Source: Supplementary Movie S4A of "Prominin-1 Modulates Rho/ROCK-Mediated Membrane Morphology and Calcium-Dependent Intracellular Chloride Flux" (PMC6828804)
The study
The authors examine what Prom1 does to cell shape, and test in cultured mouse embryonic fibroblasts (MEFs) whether it has a role in intracellular chloride after calcium uptake.

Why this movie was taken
It belongs to a rescue experiment (related to Fig. 5C). Prom1-knockout MEFs were transfected with a control fluorescent protein or Prom1 constructs, loaded with the chloride indicator MQAE (quenched by chloride, so brighter when chloride is lower), and given 5 µM of the calcium ionophore A23187. The legend lists this file as the GFP channel of the control GFP cells, which identifies transfected cells; the paired MQAE channel is S4B. The frames carry no channel label, so it is unsure whether the grey signal is GFP or MQAE. Single-panel confocal view. The paper describes imaging at 1 min intervals up to 15 min after ionophore; the file has 16 frames but no printed clock. Scale bar 10 µm.

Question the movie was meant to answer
In control knockout cells, does the fluorescence or the cell's appearance change after the ionophore, and if so how?

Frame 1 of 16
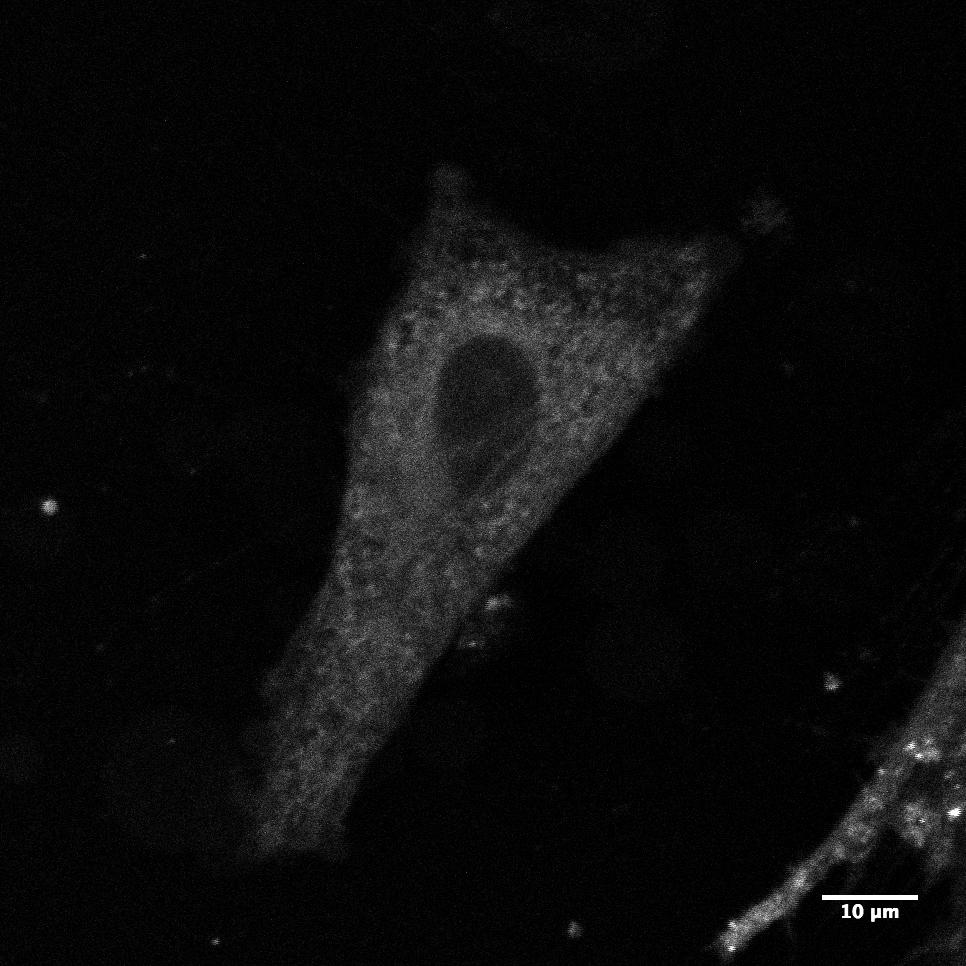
The cell in view is a mouse embryonic fibroblast lacking Prom1, a membrane protein of plasma-membrane protrusions. Fibroblasts generally hold chloride above its electrochemical equilibrium through cotransporters such as NKCC1, so opening calcium-activated chloride channels would let chloride leave. A23187 carries calcium across membranes, bypassing receptors; the experiment asks whether chloride then changes without Prom1, with MQAE brightening if chloride falls. Calcium could also activate myosin and calpain, so contraction or loosening of adhesions is a second possible outcome.

For now the cell looks intact and well spread, roughly 70 µm long, with a broad end drawn into two corners and a long tapering body. The concave edge between the corners suggests cortical tension between adhesion sites. The cytoplasm is finely mottled, its small dark spots probably organelles that exclude the signal.

The oval nucleus is clearly dimmer than the cytoplasm, whereas free GFP enters nuclei. The companion file, listed as MQAE, shows this same cell with a GFP-filled nucleus and no visible GFP in the neighbour, so the two channels were evidently exchanged and the signal here is MQAE. The neighbour is therefore an untransfected, dye-loaded knockout cell, useful for comparison; its bright puncta are possibly lysosomes or trapped dye. Whether ionophore is already present is unknown, so I treat this as the starting state.

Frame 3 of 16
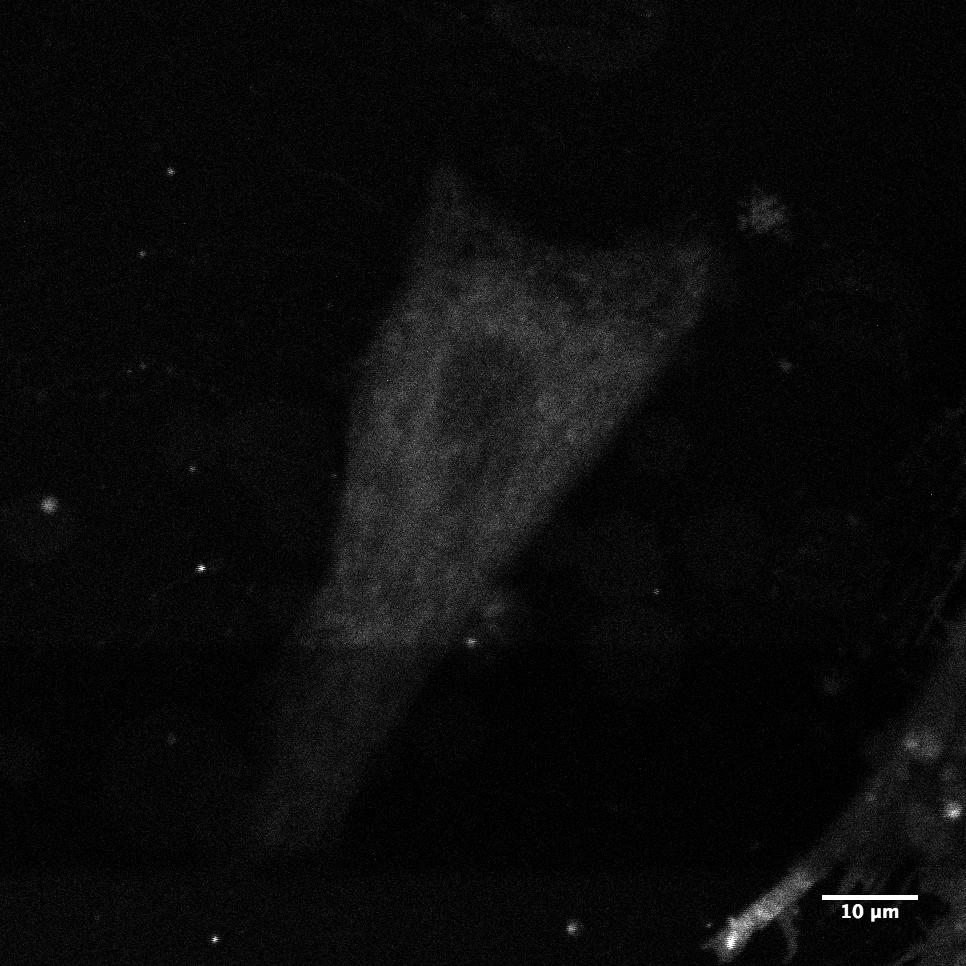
The fibroblast keeps its grip on the substrate over these first intervals, with its two corners, concave edge and long tapering body nearly where they were. It shows no rounding or clear retraction, so any calcium rise has not yet produced strong contraction or loss of adhesion.

Its MQAE signal weakens by about 30% in the body, and the cytoplasmic mottling and nuclear border soften, but much of this probably reflects the focal plane dropping toward the substrate: thin processes at the neighbour's base and specks on the glass sharpen while the neighbour's internal puncta blur. The paler nuclear contrast is therefore not good evidence that the dye is entering the nucleus. The tail's extra dimming begins at a straight line across the scan, affects empty background too and ends further down, so it is not a cellular gradient. A brief disturbance such as ionophore addition is likely, because other recordings in this study also dim around these frames.

The cell shows no MQAE brightening, so nothing yet suggests chloride loss.

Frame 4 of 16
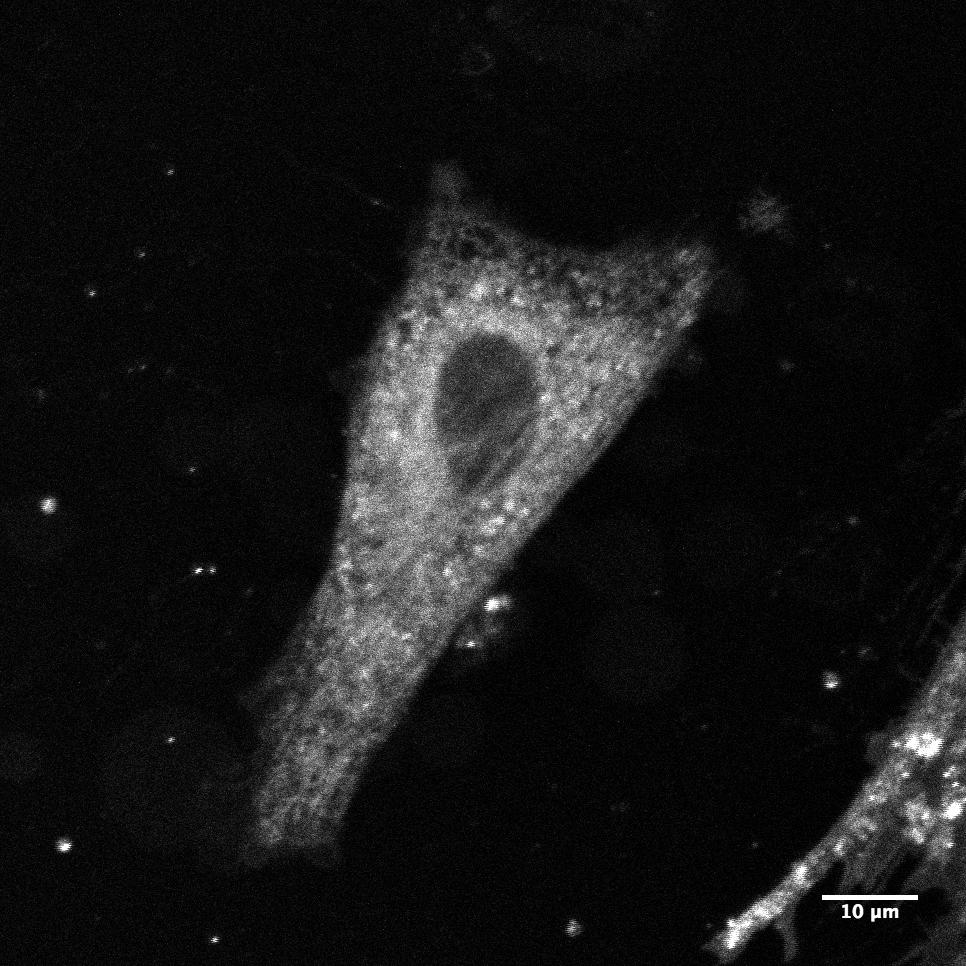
The fibroblast's MQAE signal rises abruptly, the largest change so far: within one interval the body becomes about three times brighter, and about 2.2 times brighter than at the start, when the nucleus was equally sharp. The earlier dimming has ended, but recovery alone cannot explain this. Specks already on the glass change little from the earlier minutes, GFP in the same cell gains only about a fifth between the first frame and now, and the untransfected neighbour also gains about 1.8-fold over the start. A fall in cytosolic chloride after calcium entry is therefore the expected reading, and it would be occurring without Prom1. Chloride may not account for all of it: with the quenching constant measured in mouse vomeronasal neurons (PMC4678706), a 2.2-fold gain would need more than 130 mM chloride at rest, although the constant varies between cells. A23187 is fluorescent itself and could add signal as it enters membranes.

The nucleus is once more sharply dark, so the dye has not moved into it. Bright granules beside it are probably vesicles or lysosomes. Oblique streaks across its tailward end could be envelope folds or actin cables pressing on it.

The main outline and adhesions hold, without gross contraction. Faint rounded lobes fringe one corner and the tail tip; GFP fills rounded knobs at the same places, so small blebs are plausible, as calcium can weaken membrane–cortex attachment.

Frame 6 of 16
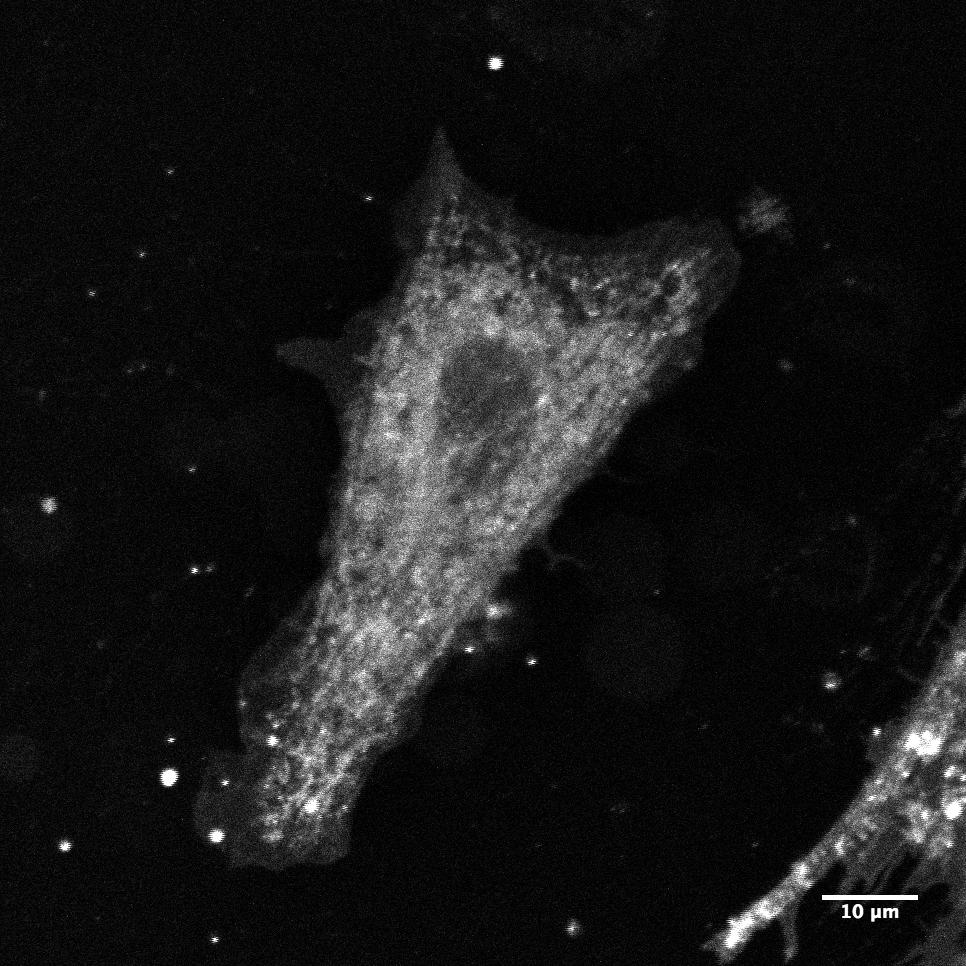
The fibroblast spreads: after one quiet interval it pushes out broad, thin, organelle-poor sheets around much of its margin within about a minute. A flap beside the nucleus, a widened corner and lobes around the tail add roughly 10% to its outlined area, and the tail edge advances about 3 µm. These are lamellae rather than round blebs, and the knobs seen earlier at the tail disappear into them. The body still holds its place, with no general contraction.

Rac-driven actin assembly could push membrane out several micrometres in a minute, and calcium might promote it, though nothing here reports either. Specks on the glass and the neighbour's thin processes look the same before and after, and GFP in the same cell reaches into the new margins in the same interval, so real spreading is much likelier than a focus shift. The faint margins seen earlier at some of these sites probably seeded the sheets. The nucleus pales slightly, which may mean the cell is flattening.

The tail's network could be mitochondria or ER. New bright spots on and beyond its lobes may be deposits rather than vesicles. After the preceding jump the body's MQAE signal stays level, so the cell shows no further clear chloride loss over these two intervals.

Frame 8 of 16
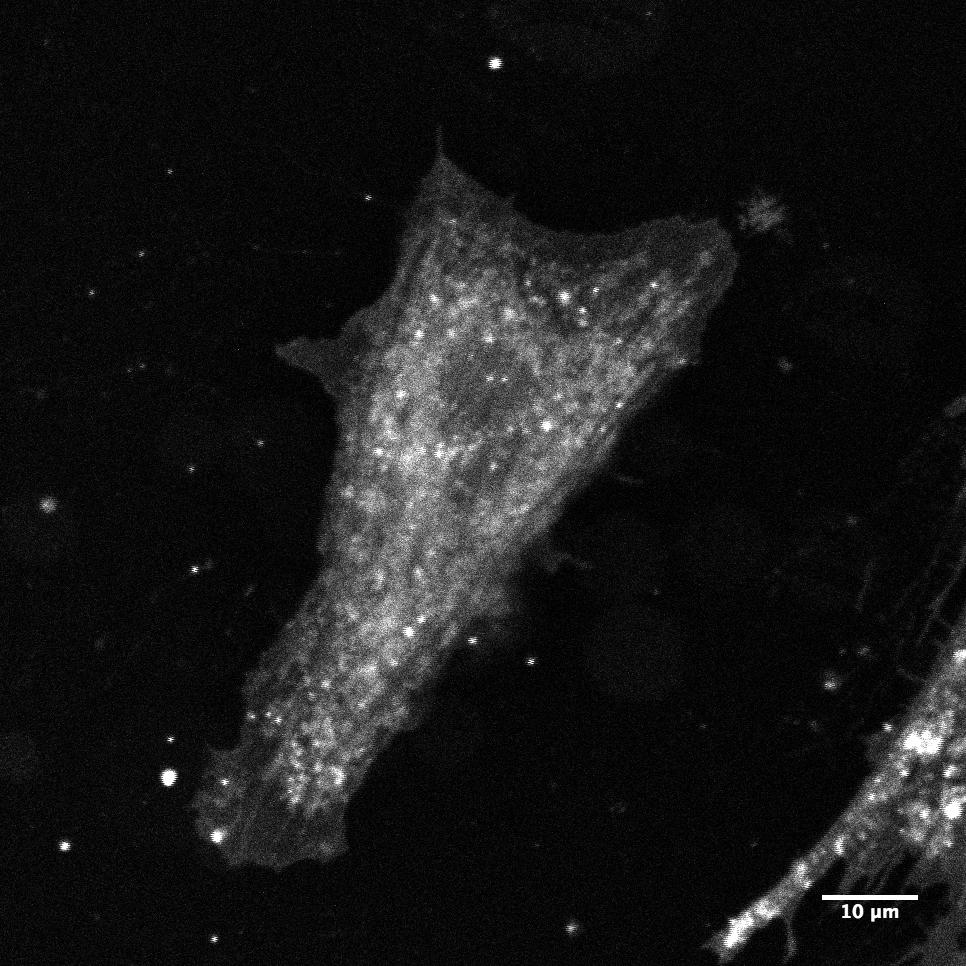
The fibroblast is reorganising its organelles while its new margins settle. Over two intervals the network in the tail gives way to separate grains and the internal pattern changes strongly from frame to frame; bright puncta become conspicuous over the nucleus, while their number in the whole cell changes little. Substrate specks stay steady, so focus alone is unlikely to explain this, though flattening of the freshly spread cell could bring other organelles into the plane. In MEFs and HeLa cells high cytosolic calcium is reported to change mitochondrial shape within minutes through Miro1 (PMC7044169, citing earlier work), so mitochondria rounding up is a good candidate; vesiculating ER, or vesicles and lysosomes collecting dye, are alternatives.

The spreading has slowed rather than reversed. The outlined area changes by only about 2%, and the sheets become brighter as cytoplasm fills them. Trimming is local: one corner narrows to a thin spike, like a retraction fibre left at an adhesion, and the tail's side lobe draws in a little. Fine parallel streaks in the tail and the other corner are probably actin bundles under tension, while the main anchors hold.

The body's diffuse MQAE signal dips and returns, ending about where it began, so the puncta are not evidence of further cytosolic chloride loss.

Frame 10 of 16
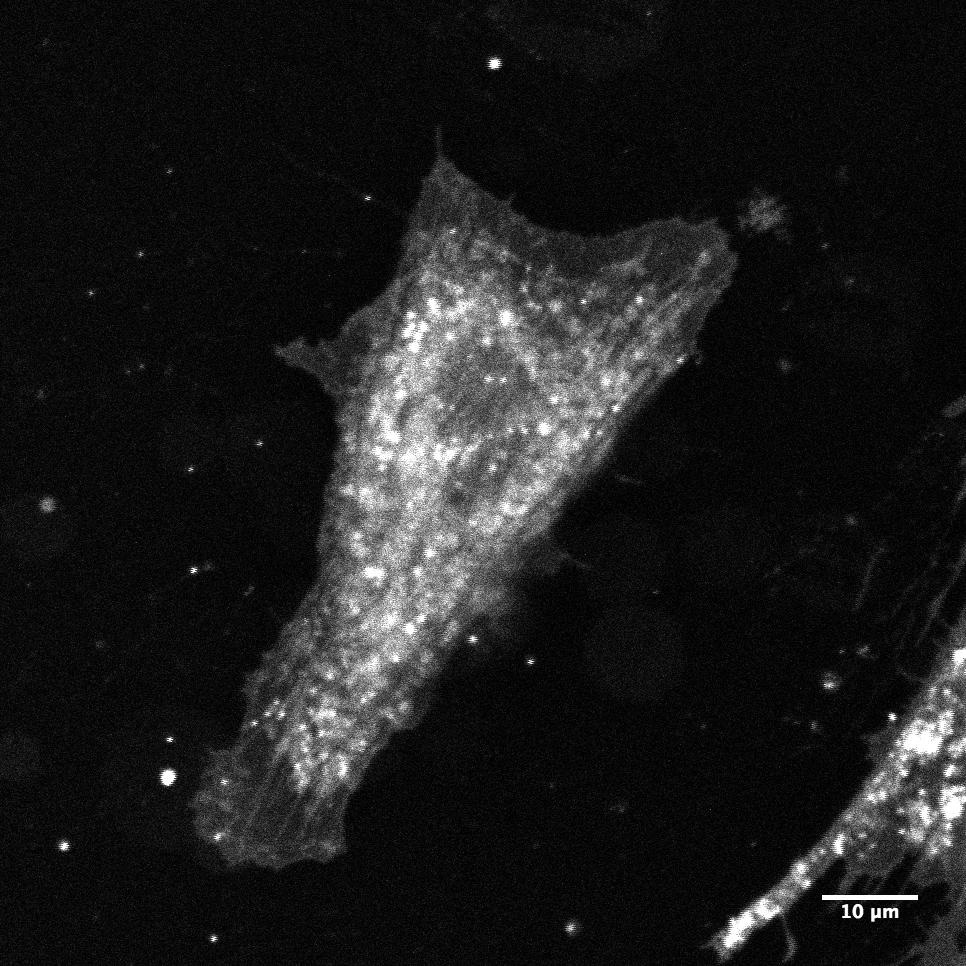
The fibroblast's MQAE signal rises again, by about a quarter over two intervals, in its diffuse cytoplasm as well as its granules, while its shape hardly changes. The thin sheets gain as much as the thick body, which is what a cell-wide fall in cytosolic chloride should do and a focus shift into thicker cytoplasm should not. Specks on the substrate gain at most about a tenth and GFP in this cell a similar amount, so only part of the rise can be shared imaging change. The untransfected neighbour brightens by nearly a fifth, suggesting a response that does not depend on transfection. Falling chloride without Prom1 is therefore the simplest reading, with dye or ionophore accumulating in membranes as the alternative.

Many granules hold their positions, and clusters beside the nucleus enlarge and persist, which fits rounded organelles or vesicles accumulating signal more than rapid trafficking. The nucleus brightens slightly but stays dimmer, with no sign of general leakage.

The corner spike and tail margin hold, so the local trimming has not become retraction: the adhesions still resist any calcium-driven tension.

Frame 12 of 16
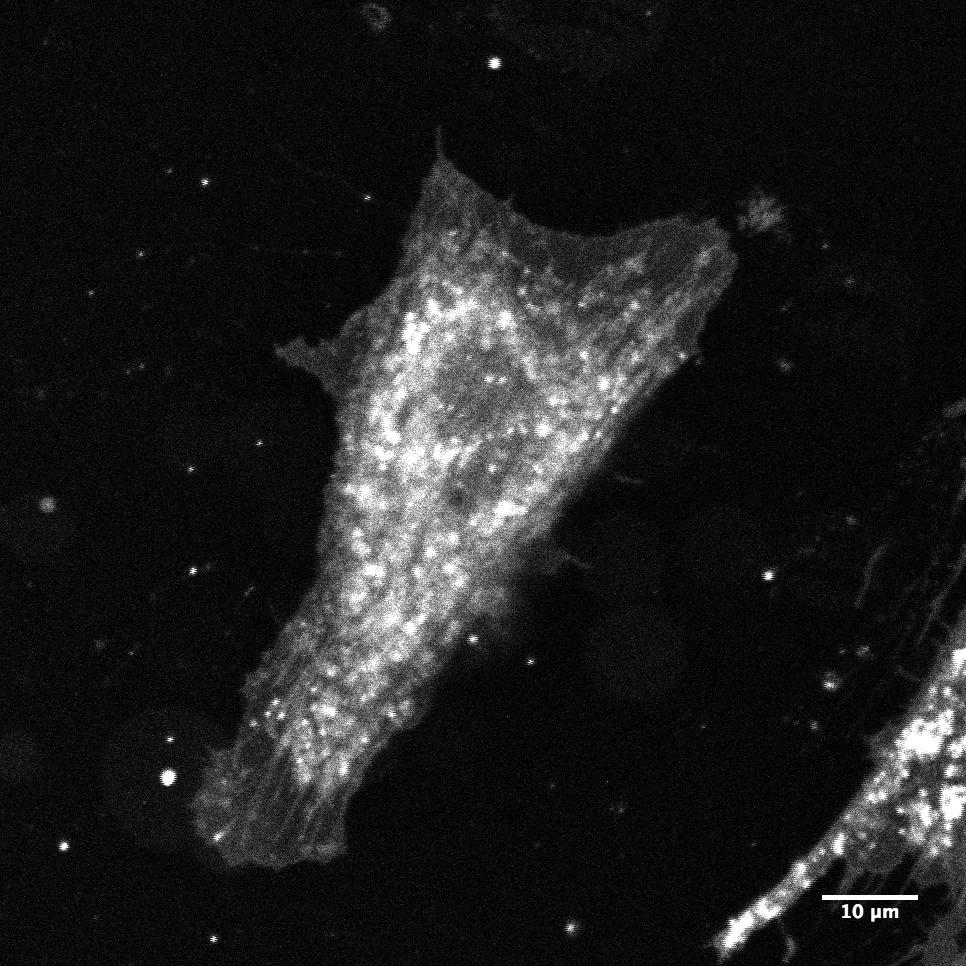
The fibroblast continues to brighten, but only by about 7%, so the response is levelling off. The thin sheets gain by the same fraction as the body, and the untransfected neighbour by nearly as much, while specks on the glass do not gain overall and GFP in the cell fades. A small further loss of cytosolic chloride without Prom1 fits this pattern better than a focus shift into thicker cytoplasm, which would favour the body. Dye or ionophore accumulating in membranes could also contribute.

Many granules keep their positions, including the row crossing the nuclear region, so they are not being rapidly transported. The nucleus stays dimmer than the cytoplasm, with no sign of general leakage.

The corner spike, concave edge and tail hold, and parallel streaks in the tail stand out slightly more, probably actin bundles anchored at adhesions. The blurred bulge on the tailward flank persists without clear growth; a bleb above the focal plane is possible, but progressive blebbing is not evident.

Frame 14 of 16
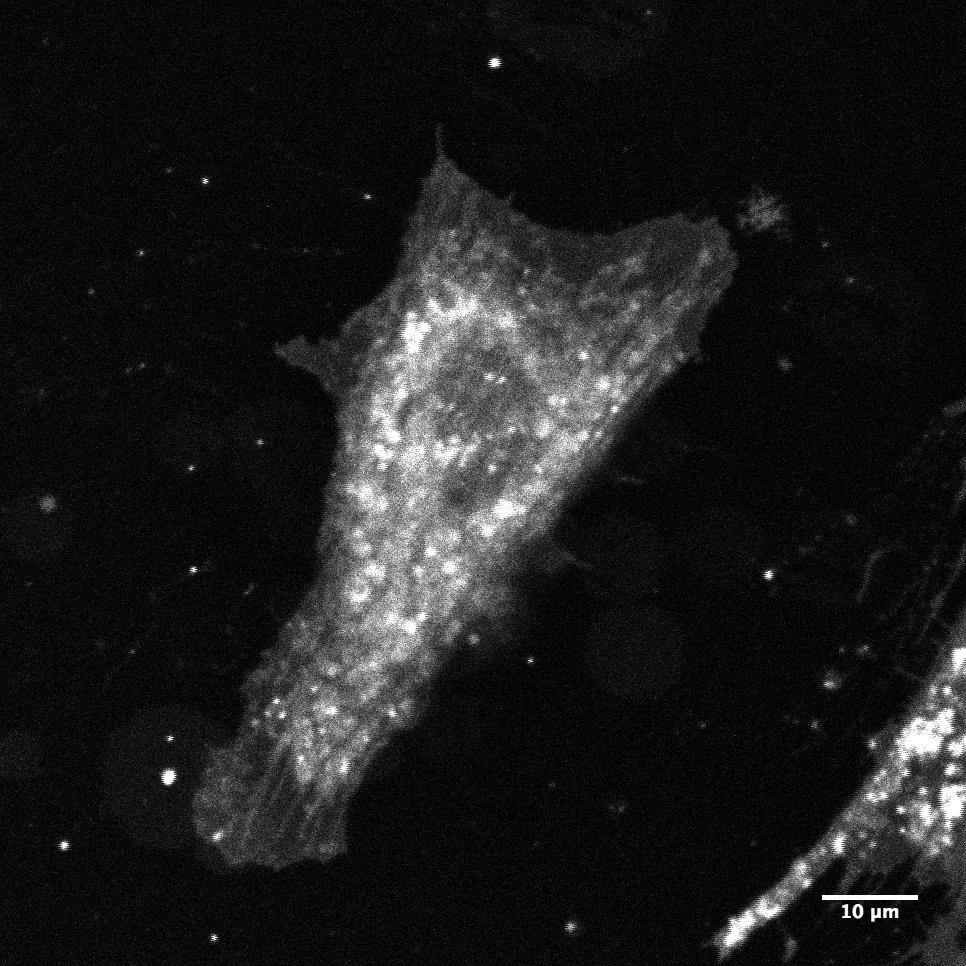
The fibroblast's brightening stops and partly reverses: over two intervals the body becomes about 9% dimmer, and its thin sheets by a similar fraction. The cell shows no continuing net chloride loss. Some chloride might be re-entering, but the untransfected neighbour also dims, by about 6%, and some specks on the glass fade, so bleaching or a focus change probably contributes. The neighbour's brightest granules cannot show this because they are at the top of the recorded range. In the main cell the granules soften and a speck beside the tailward flank blurs, which also points to focus.

Many granules can still be matched in place, including the pair over the nucleus and the large cluster beside it. Some look larger and rounder; calcium-driven swelling is possible, but blur would look the same. The nucleus remains dimmer than the cytoplasm.

The corner spike, concave edge and tail hold, so its adhesions still anchor it without progressive contraction. The flank bulge does not grow, giving no support for active blebbing.

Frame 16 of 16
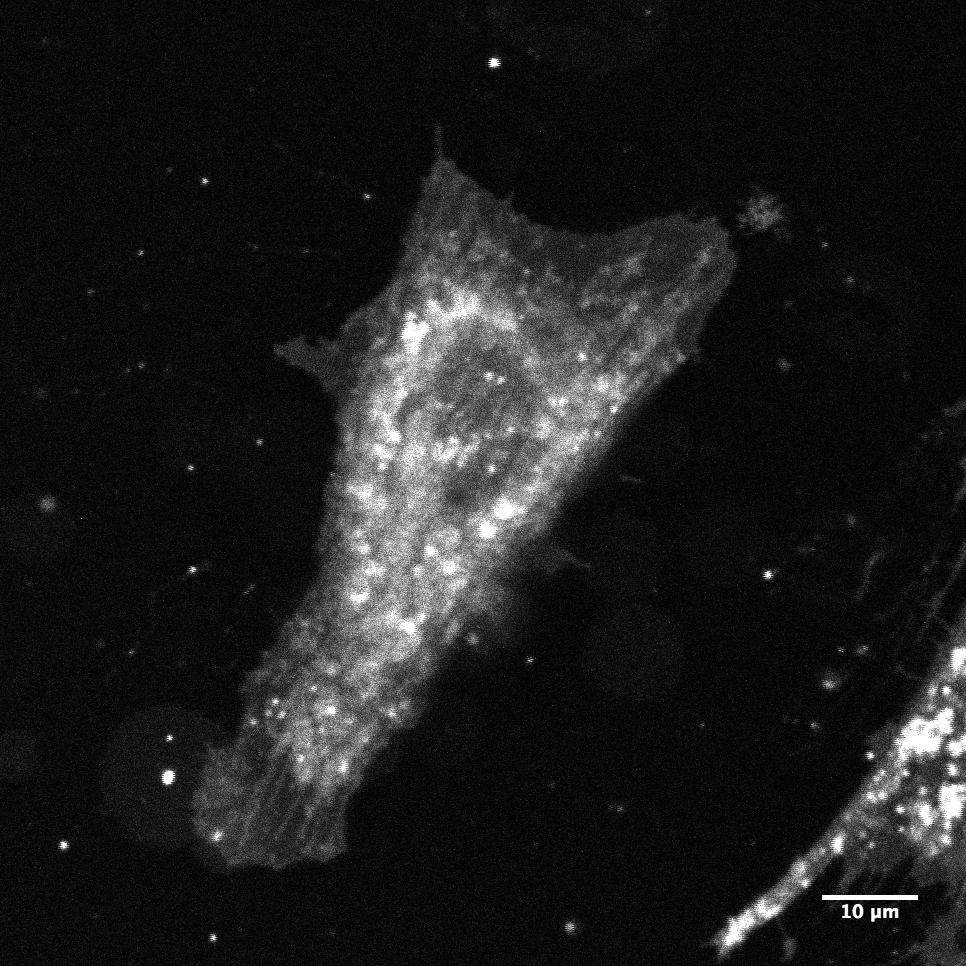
The fibroblast ends the recording in a steady state: its corner spike, concave edge, flank bulge and streaked tail all hold, so any calcium rise has not driven sustained contraction or detachment. The nucleus stays dimmer than the cytoplasm, arguing against gross membrane rupture.

Its MQAE signal dips by about 8% and then recovers, with the diffuse cytoplasm ending close to where it was two intervals ago. The neighbour and specks on the glass dip and recover together with it, so this fluctuation comes mostly from imaging and says little about chloride. The decline I reported last time did not continue, which weakens the idea of chloride re-entry or steady dye loss; chloride is probably near a plateau.

Granules beside and over the nucleus keep their places, while some smaller ones fade into the diffuse signal. Calcium is known to halt mitochondrial transport through Miro, so stalled organelles are possible, though their identity is unproven.

Overall, this knockout cell ends about 2.5 times brighter in MQAE than it began, with a more granular interior and a wider margin. That is consistent with chloride falling after ionophore without Prom1, but fluorescence of the ionophore or dye redistribution is not excluded.

